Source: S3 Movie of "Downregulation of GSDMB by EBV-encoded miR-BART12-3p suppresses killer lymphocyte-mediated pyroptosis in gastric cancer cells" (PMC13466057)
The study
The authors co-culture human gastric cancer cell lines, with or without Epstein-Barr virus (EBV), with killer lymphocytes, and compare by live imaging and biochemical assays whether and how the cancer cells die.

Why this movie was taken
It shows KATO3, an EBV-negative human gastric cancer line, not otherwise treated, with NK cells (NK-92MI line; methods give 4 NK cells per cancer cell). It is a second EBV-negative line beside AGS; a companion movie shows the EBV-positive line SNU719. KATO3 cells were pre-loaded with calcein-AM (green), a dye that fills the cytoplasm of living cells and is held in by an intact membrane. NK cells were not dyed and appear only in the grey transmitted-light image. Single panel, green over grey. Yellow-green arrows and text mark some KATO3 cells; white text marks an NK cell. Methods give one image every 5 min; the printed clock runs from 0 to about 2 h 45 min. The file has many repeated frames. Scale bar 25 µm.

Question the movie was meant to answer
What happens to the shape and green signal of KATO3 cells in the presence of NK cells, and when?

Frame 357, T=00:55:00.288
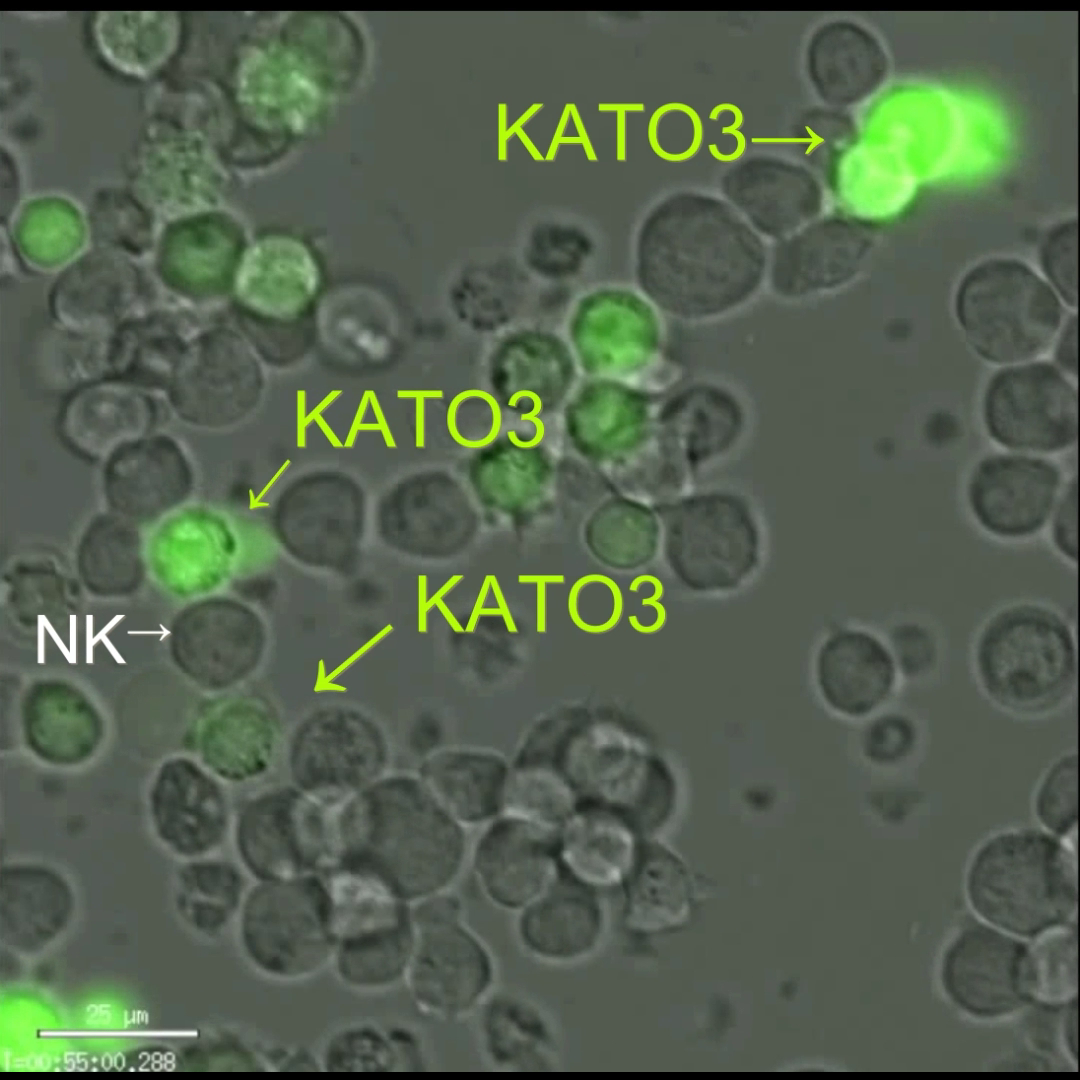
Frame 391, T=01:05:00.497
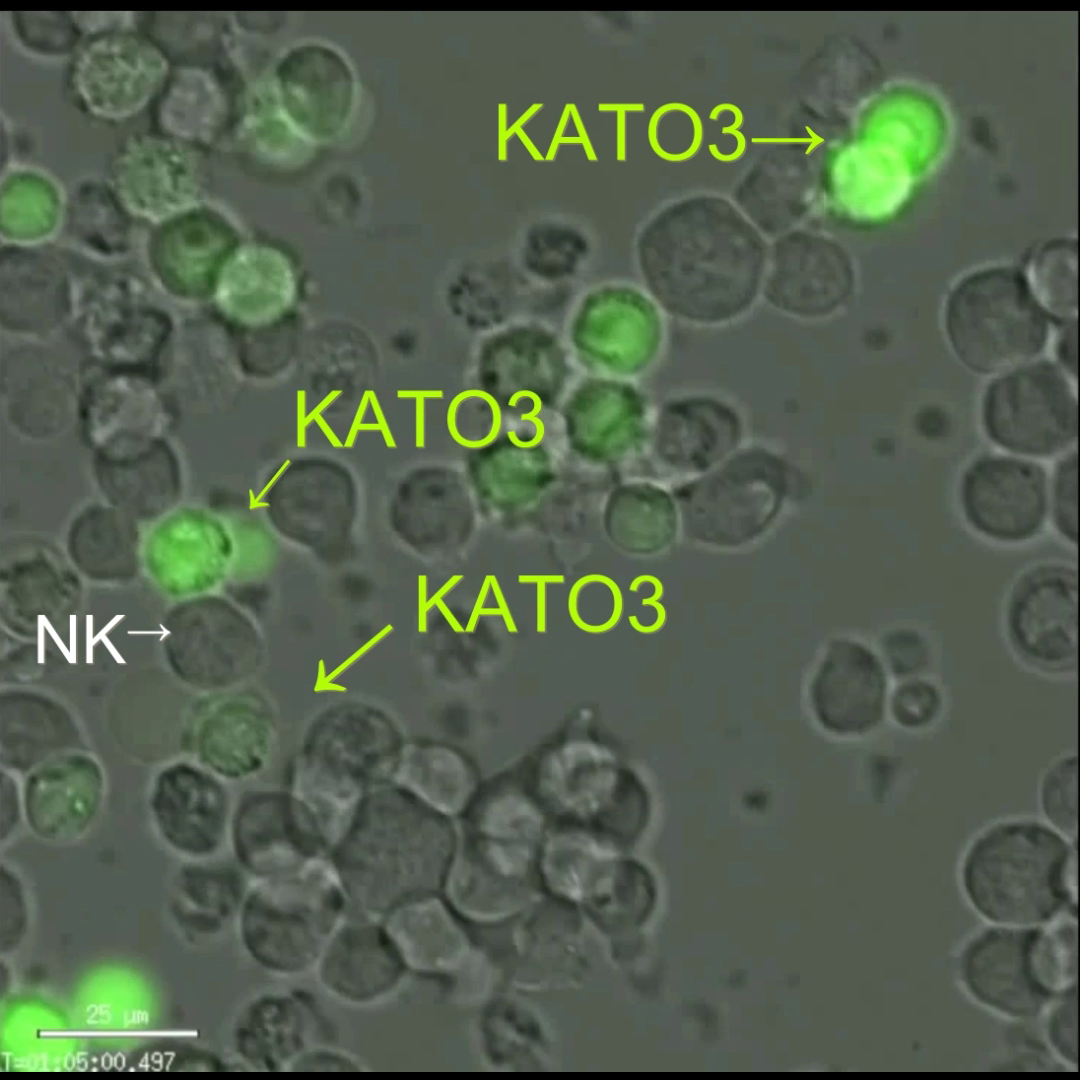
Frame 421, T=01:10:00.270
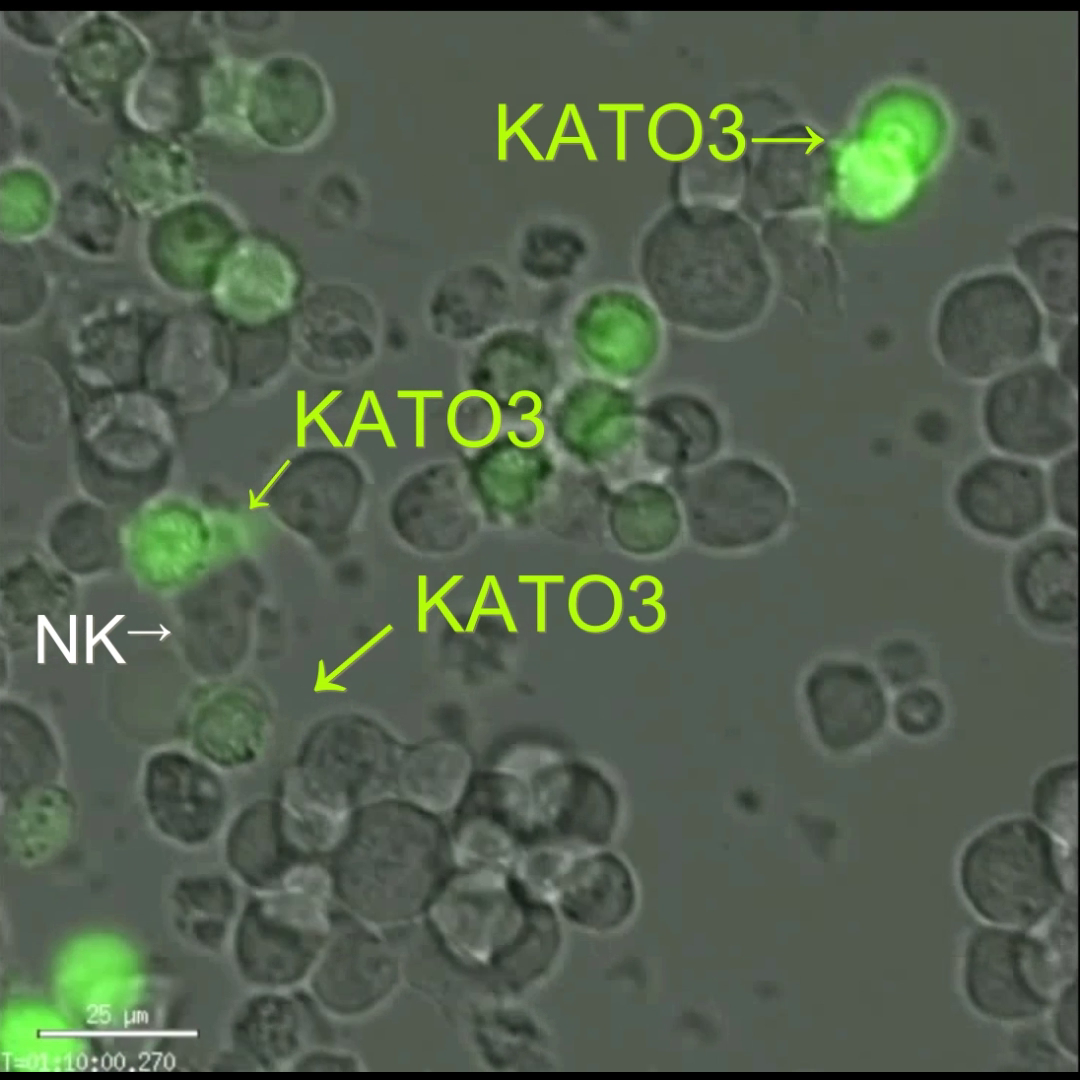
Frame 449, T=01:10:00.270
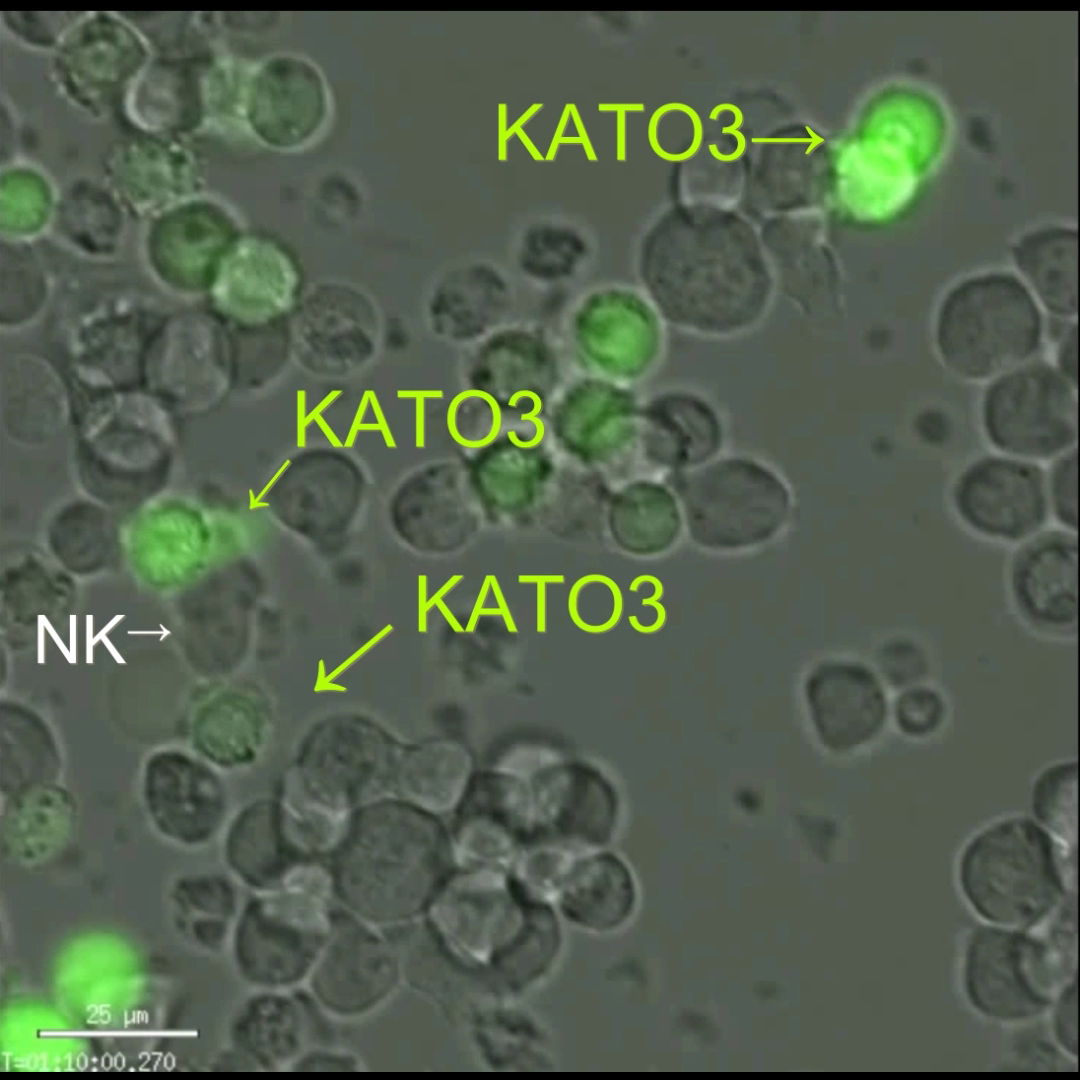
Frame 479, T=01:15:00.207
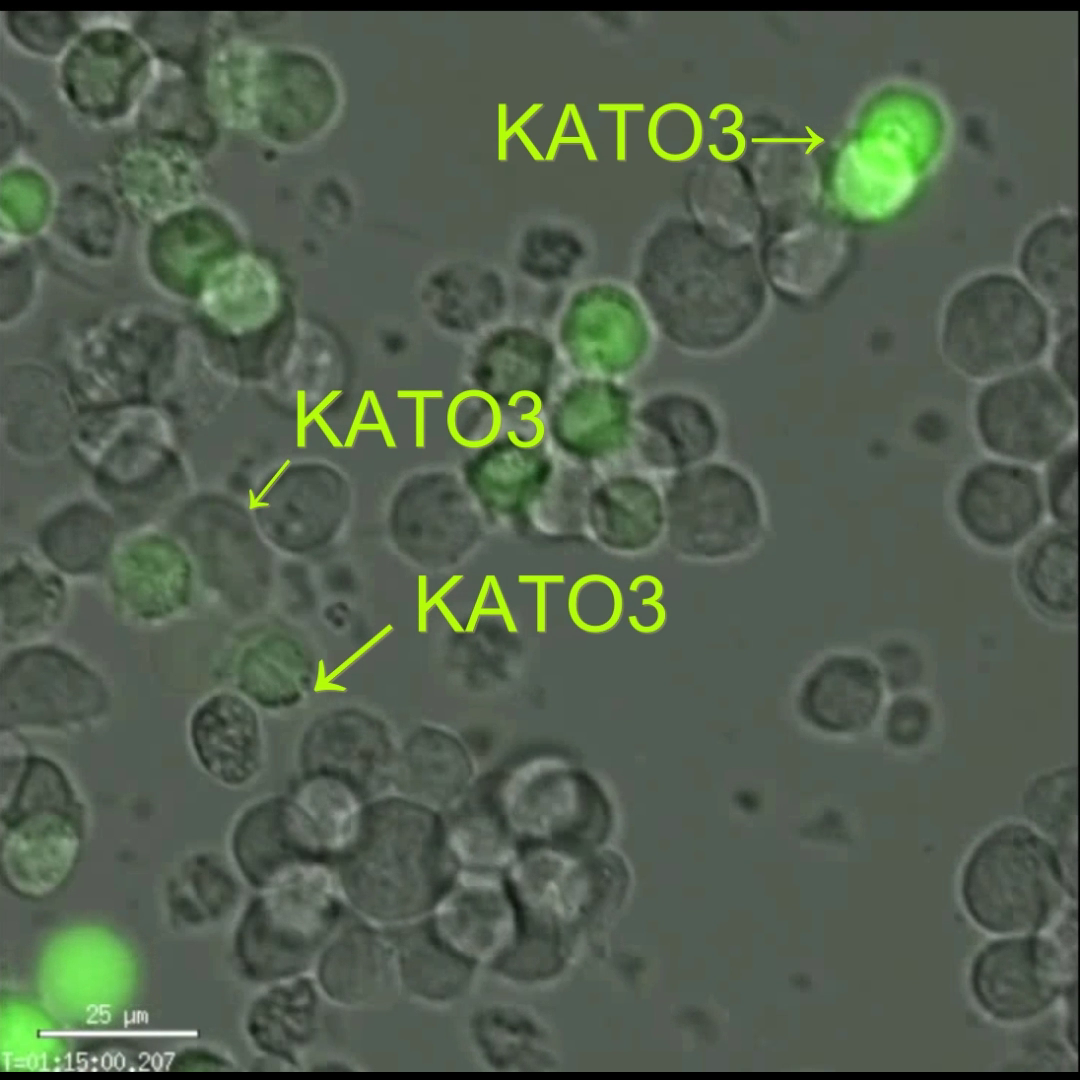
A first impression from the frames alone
A dye-filled balloon swells steadily for about 40 min, with visible dilution, before vanishing in one interval. Seen: the round body is about 12 µm across at 60 min, 15 µm at 75 min and 19 µm at 95 min. It stays smooth and evenly filled while dimming, and is gone by 1 h 45 min. Inference: if it is a sphere, 12 to 19 µm means about a fourfold volume and 2.5-fold surface increase. That is far beyond the stretch a lipid bilayer tolerates, so membrane must be supplied from folds, the cell body or exocytosis. Holding calcein while taking up water implies a barrier passing ions and water but not a roughly 600 Da dye, or a balloon refilled from the cell. This differs from the lower arrowed cell, whose balloon emptied of dye and still swelled.

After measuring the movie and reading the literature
Dying cancer cell's balloon swells, dilutes, loses dye
Beside one gastric cancer cell among killer cells, a smooth dye-filled balloon grew about four- to five-fold in volume over 40 minutes while its dye thinned out, and then its dye disappeared within one five-minute step.

When killer cells attack a tumour cell, its membrane can lift off in large bubbles. The source paper takes this ballooning as its sign of pyroptosis. The question was whether one bubble at the lower left of the KATO3 movie truly swells, dilutes its dye and vanishes. What would prove the mechanism (z-stacks, membrane dye, graded dextrans, osmoprotectant, a gasdermin-deficient control) was not done and cannot be drawn from this file.

The growth is real. With one true image per five minutes, a blurred-sphere fit gives 13.1 µm at 60 min and 22.1 µm at 100 min, 4.8-fold in volume; a disc model gives 5.5-fold. The edge sharpens as it grows, so defocus is not the cause. It has almost no transmitted-light outline while neighbouring cells do, and it touches its parent throughout. A watery bleb is the best reading.

Dilution is supported for this one balloon. From 75 to 100 min volume doubles, the concentration measure halves and summed dye is flat. But from 70 min the total rises 25%, and other optical models or a bleaching correction also make it rise, so refilling from the cell is not excluded.

The end is less clear than it looks. The dye is gone between 100 and 105 min with little stage movement, and the parent dims in that step, though it was already dimming as it left the frame. Other balloons behave differently: one in the same movie faded over 15-30 min and kept its outline, another vanished while its cell stayed green. Loss of dye is shown; bursting is not.

Growth repeats in 4 of 4 AGS balloons fitted, one doubling its diameter in 15 min. Fitted brightness clearly falls in only one of them, and summed dye rises 2.3-3.1-fold in all four, so they fill from the cell. The arrowed AGS cell and its balloon lose dye together. Control-mimic AGS balloons also grow by eye, one fading slowly. The sampled SNU719 frames show none.

Fig 1G already marks this cell as pyroptotic, without kinetics in the text read. Swelling before sudden rupture behind a size-selective barrier is known in macrophages, at 30-50% volume. What is left as new is the measured size and duration of one bleb that largely keeps its dye. The reader's point that membrane must be supplied follows from geometry; the selective barrier remains one of two readings.

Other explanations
What the object is (with the 85% above):
- Constant-size cell defocusing: under 3%. Edge blur falls instead of rising.
- Separate calcein cell rolling in from below the frame: about 5%. No cell outline, contact throughout.
- A released vesicle, no longer joined to the cell: about 7%. The neck cannot be resolved.
How it ends (separate question):
- Balloon bursts, or membrane becomes dye-permeable without bursting: cannot be told apart, about 85% together. Other balloons left pale outlines after dye loss.
- Floated out of the plane: about 15%. Parent dims in the same step, but it was already dimming and at the frame edge.
Why it dims:
- Bleaching alone: about 5%. One reference track lost about 15% over 75-100 min (47 to 40) against 51% in the balloon.
- Refilling plus water entry: fits as well as sealed dilution, and the AGS totals favour it.
Molecular cause: GSDMB pores or perforin/oncosis; this movie has no test of either.

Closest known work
Nearest opened: PMC6294780, macrophage pyroptosis: swelling starts about 13 min before lysis, volume up by up to 30-50%, balloon-like protrusions, small dyes pass in order of size, sudden rupture. Same kind of event. Left as new: one bleb measured growing 4-5x in volume over 40 min with calcein largely kept, in NK-attacked gastric cancer cells.
- PMC13466057 (source, opened): same cell marked as ballooning; no kinetics found.
- PMC5752838 (opened): review saying swelling is minimal in GSDMD pyroptosis; contrasts.
- PMC9754625 (opened): lasting ballooned shape when NINJ1 rupture is blocked; no growth kinetics in passages read.
- PMC8293990 (opened): osmotic swelling and blebbing in pyroptotic astrocytes; no calcein balloon in passages read.
- PMC10154425, PMC10657445 (abstracts only): GSDMB isoform pyroptosis; swelling activates NINJ1.

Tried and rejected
First disc fit: rms up to 10.7, spurious 55 min point and false shrinkage at 100 min; replaced by a sector-masked fit with clipping handled. Dye totals at 60 and 65 min dropped as saturated. Reference tracks merged or jumped; only the late part of one was used. S1 balloon A at 45 min (21.4 µm, rms 15.7) not used. Top-right KATO3 pair too saturated to measure. Withdrawn from my first version: that all four AGS balloons dim (one clearly does), that some doubled their diameter in 15-20 min (one did), and that the balloon is shown to burst.

